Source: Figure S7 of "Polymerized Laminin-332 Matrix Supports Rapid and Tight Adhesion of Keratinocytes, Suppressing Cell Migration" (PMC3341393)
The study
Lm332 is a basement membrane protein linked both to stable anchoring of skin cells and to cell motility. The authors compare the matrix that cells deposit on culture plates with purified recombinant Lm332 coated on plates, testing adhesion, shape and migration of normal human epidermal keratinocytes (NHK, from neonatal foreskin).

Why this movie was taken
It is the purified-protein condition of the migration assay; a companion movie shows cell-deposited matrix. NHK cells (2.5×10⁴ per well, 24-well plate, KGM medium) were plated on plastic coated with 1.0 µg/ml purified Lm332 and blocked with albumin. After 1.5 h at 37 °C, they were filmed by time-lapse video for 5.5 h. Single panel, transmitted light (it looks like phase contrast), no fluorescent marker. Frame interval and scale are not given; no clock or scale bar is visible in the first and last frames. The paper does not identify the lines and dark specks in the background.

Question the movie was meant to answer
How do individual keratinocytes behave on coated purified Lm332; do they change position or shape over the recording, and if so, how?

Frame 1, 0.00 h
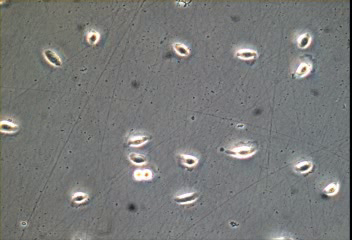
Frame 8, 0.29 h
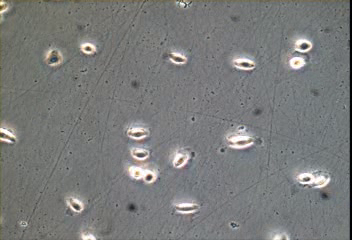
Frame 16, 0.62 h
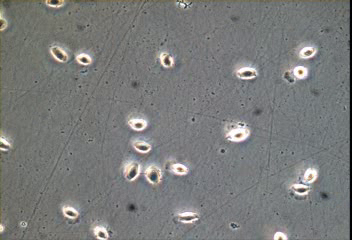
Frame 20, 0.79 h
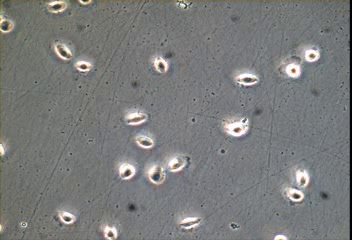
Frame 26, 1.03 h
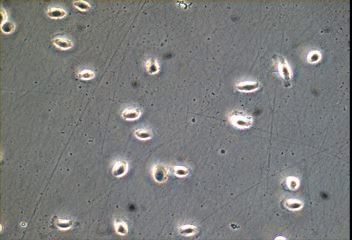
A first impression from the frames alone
Probable sister cells leave in opposite directions along their original axis and hold those courses for hours. Seen: the round pair lies side by side at 0.00 h and parts along that line. One member elongates across its path and crawls left in a nearly straight line until it reaches the left edge by about 4 h. The other also stands mostly across its path and moves right, curving downward and later upward. The notes treat the later vertical spindle and the dark-bodied cell separately; tracked back, they are the two halves of the pair. Inference: if this was a division, its axis may have set mirror-image polarity that outlasted cytokinesis by hours, since the division plane can leave each daughter with a front facing away from its sister. Repulsion during initial contact is an alternative.

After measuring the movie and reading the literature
Newborn skin-cell sisters crawl apart for hours
In one movie, the only pair of skin cells that looks freshly divided (1 of 1) crawled apart along the line of their division for about four hours, but one pair cannot show that division set their direction, and none of three divisions on another surface did the same.

What caused the opposite courses cannot be settled from this movie. It holds one division-like pair (1 of 1; full-field sheets), and the needed test, many divisions on purified Lm332 filmed from metaphase, cannot be run.

The observation itself holds. Two bright round cells touch at the start, flatten and part. A thin dark strand joins them at frames 13-16 and is gone by frame 19. This looks like an intercellular bridge, so they are very probably sisters, although mitosis is not on film.

By hand tracking, the left cell moves 131 px at straightness 0.98 on 176 degrees, to the image edge by about 4 h. The right cell moves 84 px at 0.91 on -7 degrees, then turns upward. Their headings differ by 134-178 degrees in eight successive half hours. Automatic tracks agree for the first hour after parting: 4 and 3 degrees off the joining line. No swap was seen at later contacts. There is about 2 px of shared drift in the first hour, too small to matter except in the first bin.

Is division needed to explain it? Touching cells that part must first move apart along their joining line, and cells here persist: median 2 h straightness is 0.87, and in 9 of 17 windows the next 3 h stayed within 30 degrees of the first hour. Against this account, pairs that started opposed usually did not stay so: 23 of 125 for 2 h, 6 of 45 for 3 h, 2 of 12 for 4 h. The sisters are therefore a minority outcome, though not unique, and were picked after viewing.

Contact repulsion is hardly tested: only one valid unrelated contact was found. Of three divisions in the companion movie on cell-deposited Lm332, none gave a sustained departure along the axis; one pair stayed joined. In the other two the sisters still moved 130 and 141 degrees apart, so sisters part, but not along the axis. That substrate suppresses migration and follow-up was short.

I favour respreading away from the sister followed by ordinary persistence, at about even odds. Axis memory and repulsion stay open.

The source paper measures total path length, with no sister analysis in the passages read or in Figure 6. The nearest known result is PMC10553821, where newborn mesenchymal cells disperse persistently for about 3 h after an opposite jump. What is left as new is one keratinocyte pair on purified Lm332.

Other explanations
1. Division plane sets mirror-image polarity lasting hours, the first reader's inference (about 20%). For: axis and net headings agree within about 10 deg over 4 h in this 1 pair; staying opposed for 4 h is a minority outcome in other pairs (2 of 12). Against: n = 1, picked after viewing; 0 of 3 companion divisions follow the axis, on another substrate; the right cell's bins range from -37 to +37 deg.
2. Contact repulsion (about 18%). For: it would give the same picture, and it can act on sisters too. Against: weak. Of three automatic contact-then-release events one is this very pair (confirmed by position). One neighbour contact gave 5 and 78 deg off outward. The other (57 and 31 deg) is clipped at the bottom edge and is not usable. One valid control cannot decide.
3. Coincidence after a trivial parting (about 11%): cells that part must first move apart along their joining line, and 2 of 12 opposed pairs stay opposed for 4 h anyway.
4. Swap, drift or repeated frames (about 1%): drift of about 2 px exists in the first hour but is far too small; no swap seen.

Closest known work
Nearest, opened: PMC10553821, newborn mesenchymal daughters in embryonic skin. Same: rapid, persistent migration for about 3 h after division, modelled as a mitotic jump in diametrically opposite directions then a persistent random walk. Differs: mesenchyme in tissue, many divisions; basal epidermal daughters there stayed adjacent, and chick cells did not show raised persistence. Left as new: one isolated human keratinocyte pair on purified Lm332.
PMC6131553 (opened): polarised, asymmetric divisions in keratinocyte sheets; passages read do not describe sisters leaving in opposite directions.
PMC2893098 (opened): centriole movement during cytokinesis in epithelial lines, not later headings.
PMC9730121 and PMC7614879 (abstract openings only): bridge tension and traction in abscission; respreading after mitosis and retraction-fibre memory.
From memory, untested: Albrecht-Buehler 1977 on mirror-image daughter 3T3 tracks; searches 30 and 34 did not return it.

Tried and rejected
My earlier statement that the stage is fixed was wrong: a better match shows about 2 px drift in the first hour. My earlier statement that persistence is enough was too strong: opposed pairs usually do not stay opposed. Whole-frame phase correlation was unreliable. Identity swaps: none seen. The contact control has one valid unrelated event. The automatic tracker breaks at contacts, and 15 of 52 tracks were dropped for jumps or little movement. A crowded fourth companion candidate was not scored. Standing across the path is not special to sisters: most cells here do so.

